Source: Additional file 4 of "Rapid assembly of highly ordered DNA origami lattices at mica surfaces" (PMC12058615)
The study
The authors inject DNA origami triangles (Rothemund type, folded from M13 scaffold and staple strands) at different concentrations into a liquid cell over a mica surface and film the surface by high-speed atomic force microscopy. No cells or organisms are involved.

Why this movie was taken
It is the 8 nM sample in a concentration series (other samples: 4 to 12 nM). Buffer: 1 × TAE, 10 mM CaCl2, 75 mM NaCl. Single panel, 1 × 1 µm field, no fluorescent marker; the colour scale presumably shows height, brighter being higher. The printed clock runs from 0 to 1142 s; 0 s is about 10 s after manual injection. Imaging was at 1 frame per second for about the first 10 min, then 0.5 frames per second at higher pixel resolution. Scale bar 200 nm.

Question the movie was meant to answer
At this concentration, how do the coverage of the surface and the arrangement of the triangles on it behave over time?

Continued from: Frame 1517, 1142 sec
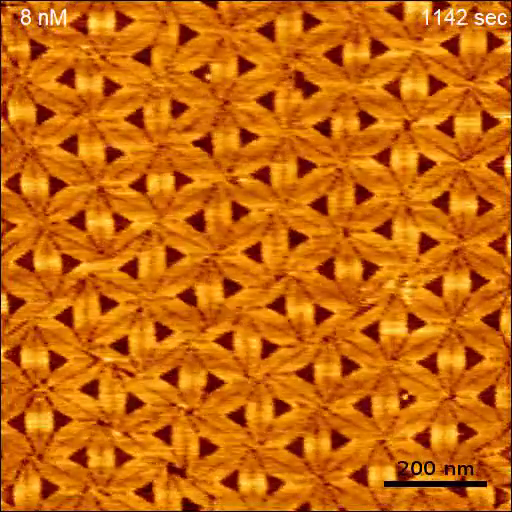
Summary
DNA origami triangles bind mica through weak Ca²⁺ bridges, which Na⁺ probably loosens further, as in related origami lattices [PMC9853508]. This lets them stay adsorbed yet slide, turn and exchange, so arrivals supply crowding while mobility turns crowding into order. The mica shows no triangles at 0 s. About 25-27 have appeared by 3 s, 30-35 by 10 s and 55-60 by 80 s, when they form only short-lived corner and edge contacts. Filling slows, then speeds up from about 107 s to reach roughly 90-95 at 134 s, with short alternating rows. By about 190 s the area above bare mica has levelled off, and a nearly complete monolayer of roughly 105-120 triangles has formed.

Oppositely pointing neighbours then settle into repeating edge-to-edge pairs. By 490 s these form a long-range lattice, split by a zigzag boundary. From then on the layer holds its filling while sites open and refill and misfit moves around. The boundary partly relaxes, staggers again after a triangle-sized opening at about 898 s, and is largely replaced by facing pairs between 1112 and 1142 s. Tip contact may have assisted this rearrangement.

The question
The movie answers this clearly for one field at 8 nM. Coverage rises unevenly: triangles and their holes aside, the area above bare mica is about 44% at 80 s, 47% at 107 s, 63% at 134 s and 75% from about 190 s. The triangle count then holds near 115 per square micrometre within counting error. The 0, 80, 134, 490 and 1142 s frames show this progression.

Arrangement lags behind coverage: mixed orientations at 80 s, short rows in several directions at 134 s, a lattice with a boundary at 490 s, and mostly facing pairs around six-triangle junctions at 1142 s. Improvement is not steady, because alignment declined from about 900 to 1072 s.

The movie only partly explains the cause. It cannot separate spontaneous annealing from tip-driven motion, or show whether 8 nM is better than other concentrations.

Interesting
1. Local loss unlocks the lattice in both directions. An opening at about 898 s was followed within some 30 s by a stagger spreading down from it, while several openings at 1112 s were followed by replacement of the staggered columns with facing pairs by 1142 s. Missing triangles may give caged neighbours room to slide, towards worse or better order. I am confident in the sequence, but unsure of the mechanism. Test: image with intermittent scanning or lower force, and compare with unscanned areas.

2. Passing a jamming limit. At 121 s, 70-75 triangles cover about half the area, by my estimate near where immobile, randomly landing triangles should jam, yet filling was speeding up from about 107 s. Sliding may merge scattered gaps into landing sites. Confidence is moderate, since lateral entry could contribute. Test: vary Na⁺ to slow sliding, and track labelled arrivals.

3. A preferred direction. Many triangles have an edge roughly perpendicular to the scan lines by 80 s, and the pairs keep it to 1142 s, apart from a tilt of about 10° near 242 s. The study's four other samples end within about 5° of the same direction. This points to the scan axis, unless one mica crystal was re-cleaved in the same mount. The alignment is clear; its cause is not. Test: rotate scan direction and mica independently over repeated preparations.

